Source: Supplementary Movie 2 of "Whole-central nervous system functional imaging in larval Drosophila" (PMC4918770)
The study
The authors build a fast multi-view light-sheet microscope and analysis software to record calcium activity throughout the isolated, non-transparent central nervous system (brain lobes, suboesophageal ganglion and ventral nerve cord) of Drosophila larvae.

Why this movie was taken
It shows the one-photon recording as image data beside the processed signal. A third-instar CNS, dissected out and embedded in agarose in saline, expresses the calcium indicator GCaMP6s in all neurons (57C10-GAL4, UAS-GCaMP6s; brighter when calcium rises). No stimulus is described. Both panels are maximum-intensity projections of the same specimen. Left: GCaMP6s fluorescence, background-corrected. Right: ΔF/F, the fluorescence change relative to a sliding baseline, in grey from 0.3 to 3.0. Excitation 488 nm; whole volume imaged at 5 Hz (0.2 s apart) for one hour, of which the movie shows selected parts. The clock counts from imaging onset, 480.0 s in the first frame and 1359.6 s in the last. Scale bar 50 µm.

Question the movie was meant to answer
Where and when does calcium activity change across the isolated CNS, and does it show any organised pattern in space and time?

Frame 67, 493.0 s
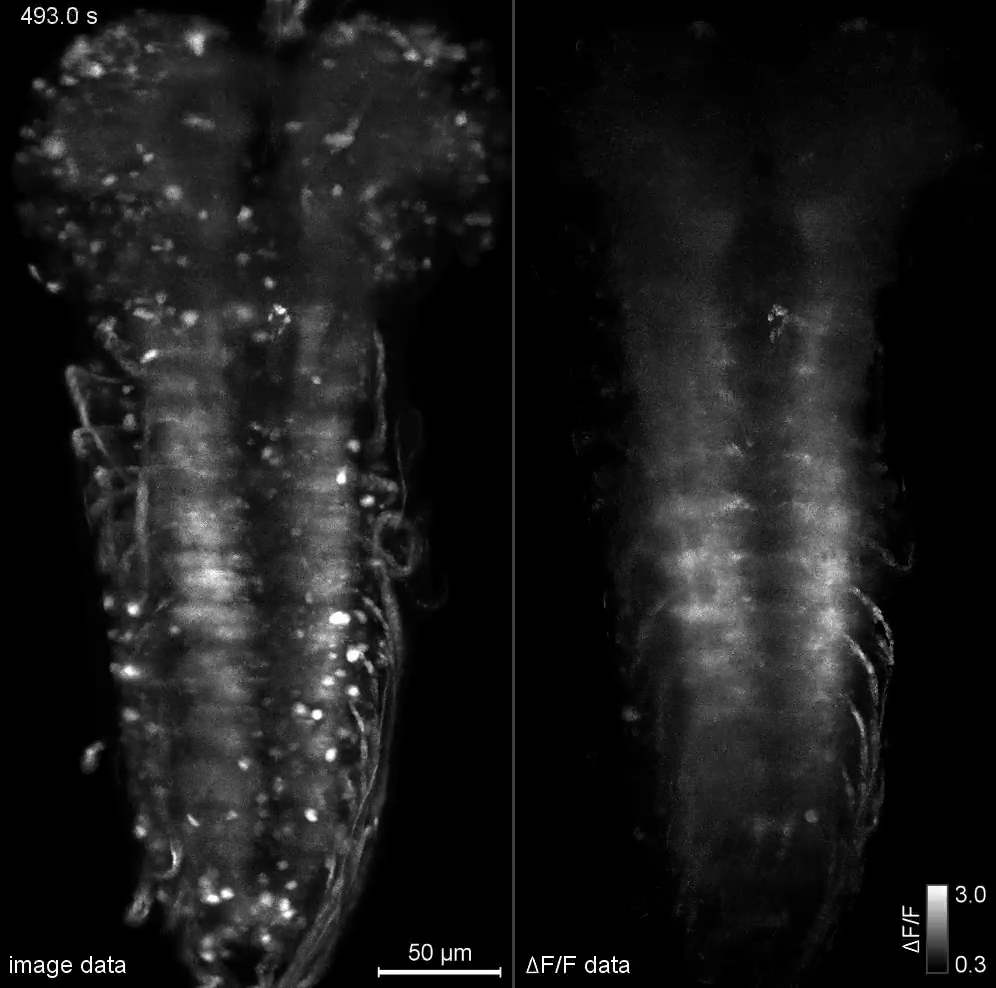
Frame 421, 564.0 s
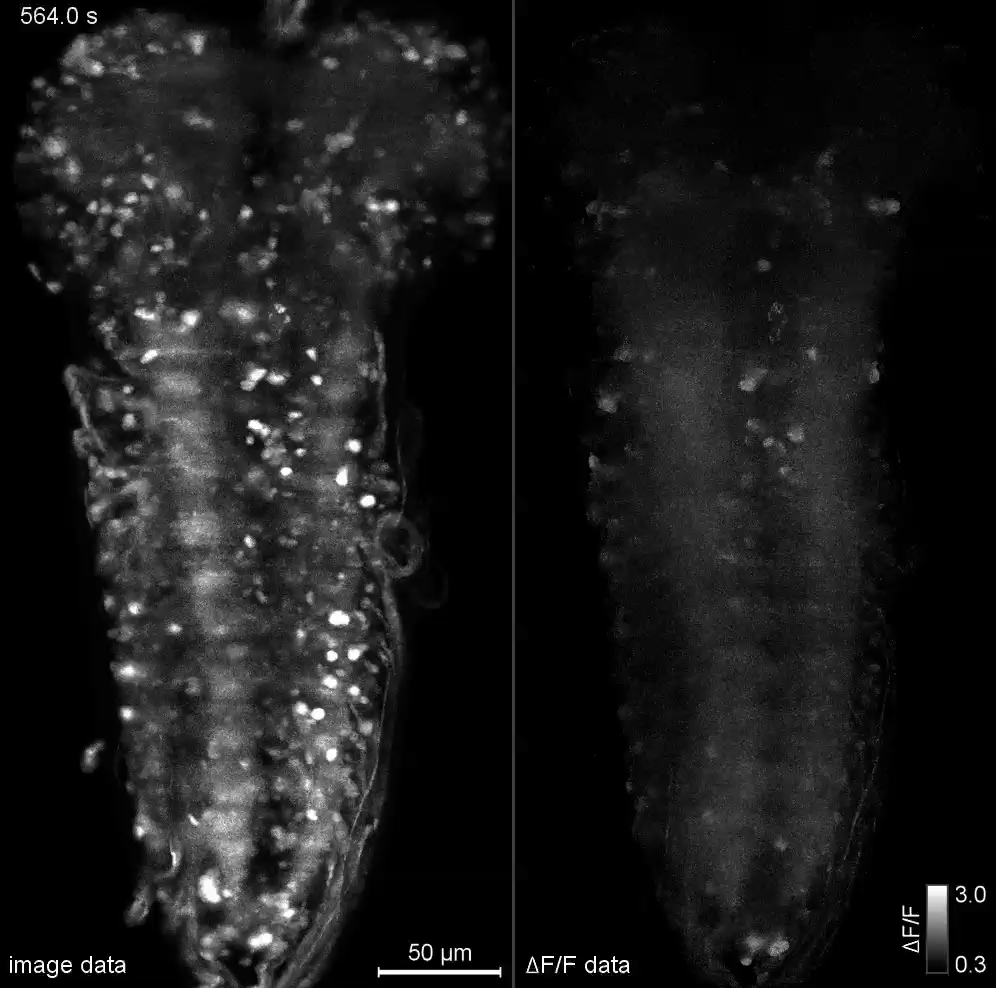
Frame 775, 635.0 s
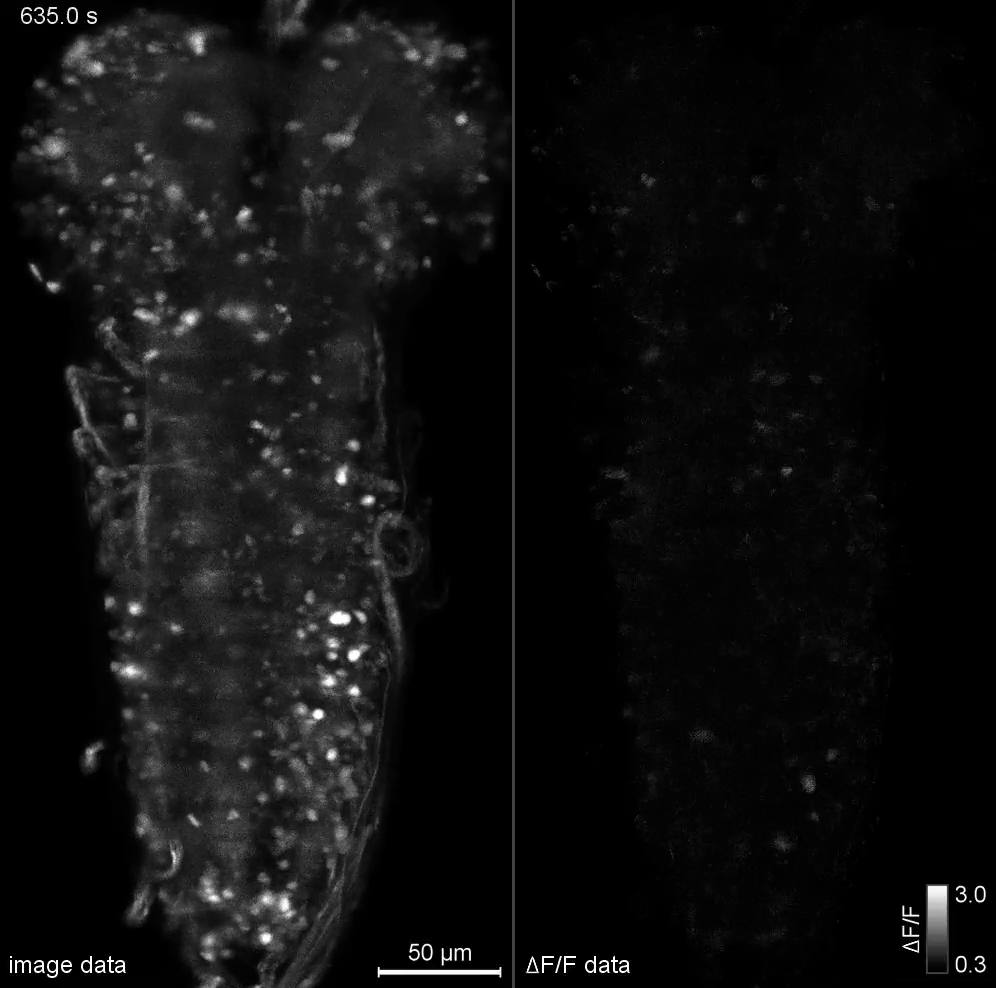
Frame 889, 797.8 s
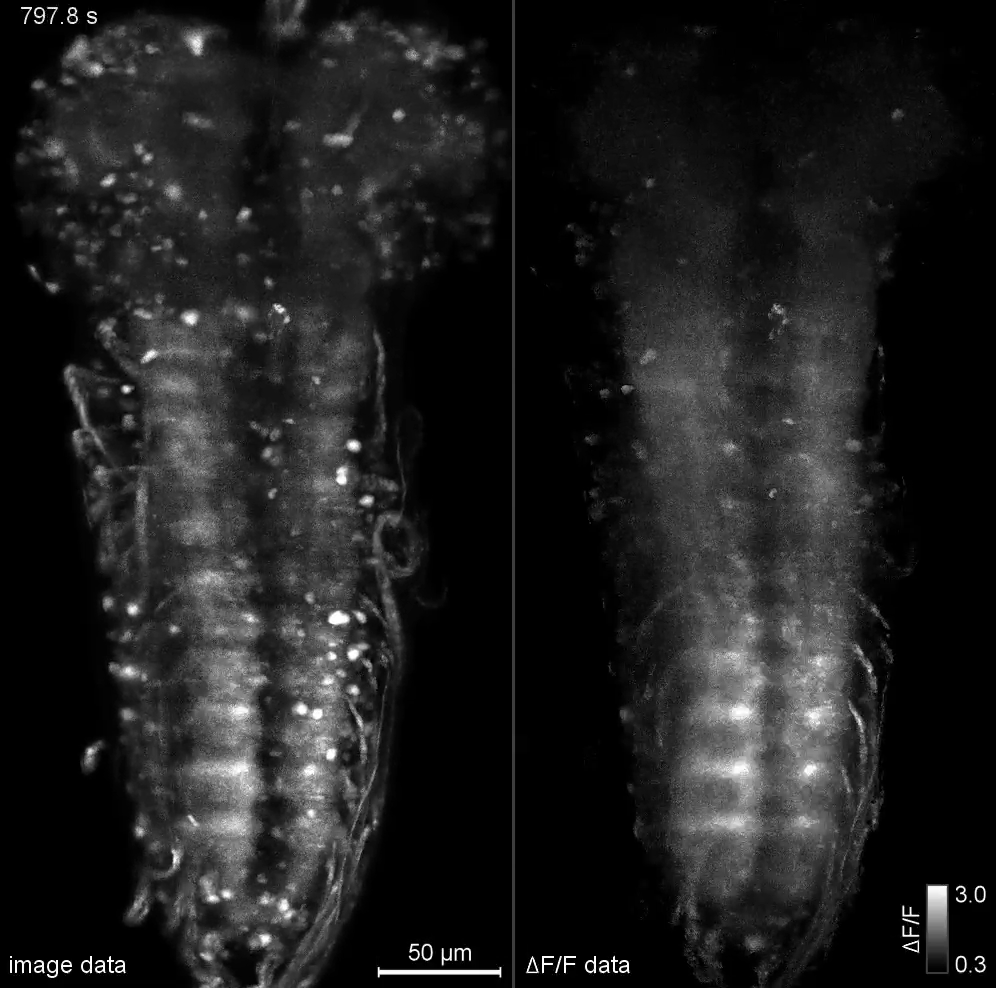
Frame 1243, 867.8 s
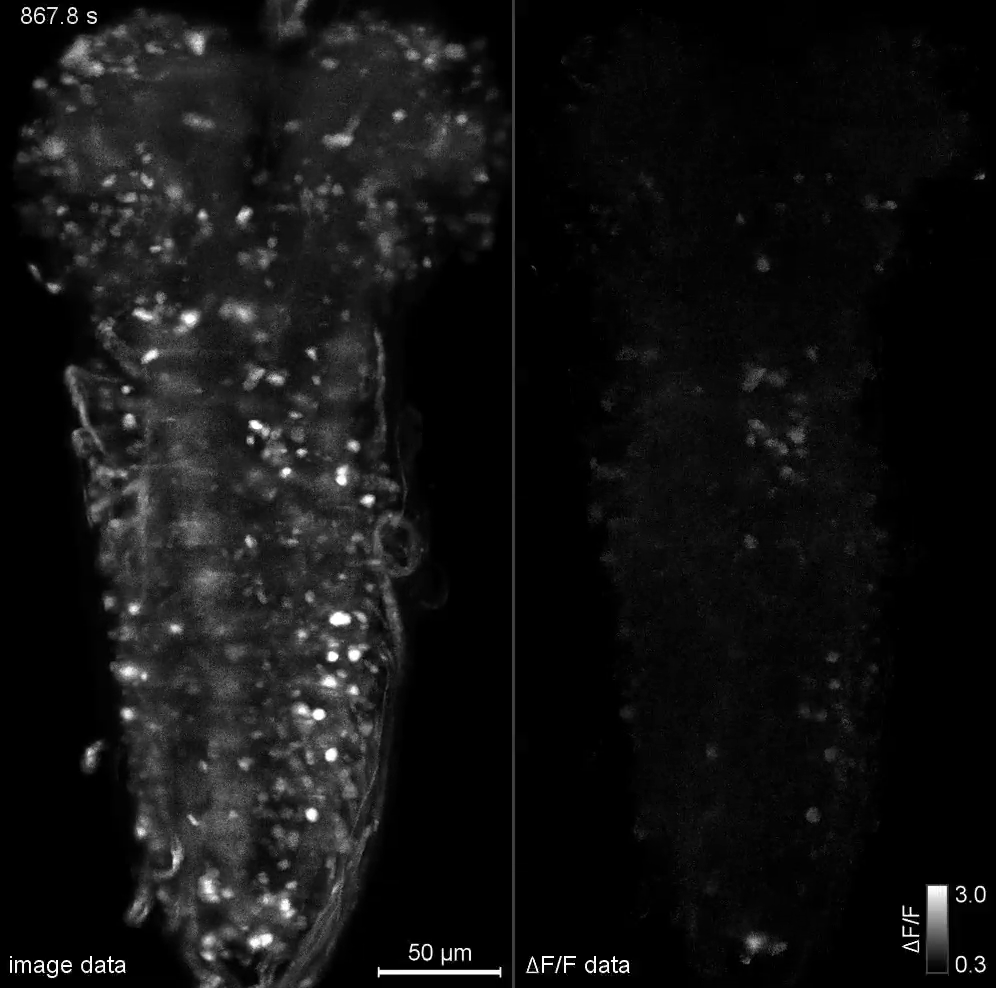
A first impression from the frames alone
Forward and backward waves may light different compartments of the same segments. Seen: in forward-type events (797.8, 899.8 s) and the burst at 1311.6 s, each segment shows sharp transverse bands, brightest close to the midline. In backward-type fronts (493.0, 827.8, 1147.6, 1183.6 s) the signal is smoother and more longitudinal, with strong central or lateral parts. The notes treat the two wave types as the same activity in opposite order. Established: some larval interneurons are selective for crawling direction. Inference: the pan-neuronal projection may be showing direction-specific premotor territories, in which case one frame could identify the direction without any travel information.

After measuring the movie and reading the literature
Forward waves light nerve cord nearer its midline
In one isolated fly larval nervous system, all 11 waves resembling forward crawling lit the tissue near the midline of the abdominal segments more strongly, relative to neighbouring tissue, than any of 14 waves resembling backward crawling; this has not been reproduced in a second specimen.

Limits first. The decisive tests, matched three-dimensional profiles and several specimens with many forward waves, cannot be run on these movies. The only independent specimen has one forward wave, and it does not show the medial gain. The result belongs to one nervous system.

When a fly larva crawls, activity sweeps along the nerve cord, back to front for forward and front to back for backward. The isolated cord makes both. Do they differ only in order, or also in which part of a segment is active?

In this recording they differ. I sorted waves by travel direction alone: 14 backward in 3 bouts and 11 forward in 4 episodes. Central neuropil rose equally in both, about 90 grey levels, but tissue near the midline rose by 65 in forward and 42 in backward waves. The medial-to-central ratio was 0.82-0.98 in 11 of 11 forward and 0.55-0.67 in 14 of 14 backward waves. Raw fluorescence and three other definitions of the peak agree.

Ordinary explanations do poorly. Waves starting from a quiet cord still separate. Forward waves at 597 s and 900 s lie between backward bouts and follow the rule. Forward waves rise more slowly, yet medial and central tissue share nearly the same time course, and using each pixel's own maximum keeps the difference.

Other results weaken the claim. Three of six ambiguous or synchronous events also have forward-like ratios, so the pattern may mark posterior-started or synchronous activity. Three narrow midline definitions overlap. A profile classifier was right for 90% of single-segment snapshots from unseen waves, but 72% in the most posterior band, and its late-to-early transfer (84%) barely beats always guessing backward (82%). The lateral preference in backward waves reverses with phase. Both zones light in both directions, so 'compartments' overstates it. In the frontal view only the right core shifts dorsally and medially.

The authors' dorsal information-gain maps peak at the midline for forward waves and dip for backward, an indirect agreement, perhaps from the same animal.

The best explanation is unequal recruitment of direction-dependent premotor and motor neurons; this cause is inferred. Zarin et al. found differentially recruited motor neurons with medial inputs. Park et al. mapped pan-neuronal voxels by direction, but reported a backward-specific structure in anterior segments. Figures 2-5 and 7 and the passages read do not report the amplitude difference. What remains new is a modest, unreplicated medial bias of forward waves.

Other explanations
1. Medial weighting marks posterior-started or synchronous activity, not forward travel. For: 3 of 6 excluded events reach the forward range. Not tested separately. About 20%, partly compatible with the best explanation.
2. Wave phase or speed: forward waves rise earlier and more slowly and their last-2-s rise is smaller (p=0.009). Against: separation survives each pixel's own maximum; medial and central time courses are nearly the same within each direction. 1 s sampling limits this. About 8%.
3. Baseline or bout state. Against: five low-baseline waves separate and so does the raw panel. About 4%.
4. Drift or bleaching. Against: interleaved forward episodes at 597 and 900 s follow the rule. The weak late-to-early classifier gives no extra support. About 3%.
5. Projection or scatter: a dorsal source could appear medial in a maximum projection. Exact location not settled; about 10%.
6. Same motor neurons with altered timing (Zarin et al.) rather than different premotor cells: cannot be separated here.

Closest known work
Nearest opened: PMC6037780 (passages; Park 2018). Same: pan-neuronal GCaMP, classified forward and backward patterns, voxel correlation maps; finds a backward-specific dorso-medial structure in anterior neuromeres. Differs: other place and other direction; its Fig. 3 maps were not viewed, so a medial forward signal could be visible there unremarked.
PMC6994239 (opened, passages; Zarin 2019). Same: direction-dependent recruitment and a mediolateral map; VO motor neurons medial. Differs: muscle imaging and anatomy, no whole-neuropil calcium profile.
PMC4637366 (opened, passages; Pulver 2015): segmental forward and backward waves in glutamatergic neurons; no mediolateral comparison in passages read.
Seen as abstracts only: PMC6572865, PMC8134441, PMC4829418, PMC6097840 (direction-selective neurons).
Left as new: a graded medial excess in abdominal pan-neuronal calcium during forward waves, in one specimen.

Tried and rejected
Rejected as main cause: raised baseline, amplitude, time order, one-sidedness, ΔF/F processing, peak misalignment. Rejected from the first reading: a firm lateral excess in backward waves (reverses with phase) and separate compartments (both zones active in both).
Discarded: the first frontal/lateral comparison (normalisation distorted by cell bodies) and the first two-photon map (row-splicing artefacts), where the forward map's correlation with the backward mean (0.87) was inside the range of single backward waves (0.85-0.97), which does not support a distinct pattern.
Tests needed but not run: matched 3D profiles (only projections exist), 0.2 s timing (not decoded), and more forward waves in other specimens (not available). A zone count in a check: the three narrow strips give backward max/forward min 0.54/0.49, 0.56/0.49 and 0.63/0.62; all three overlap, so 9 of 12 definitions separate.

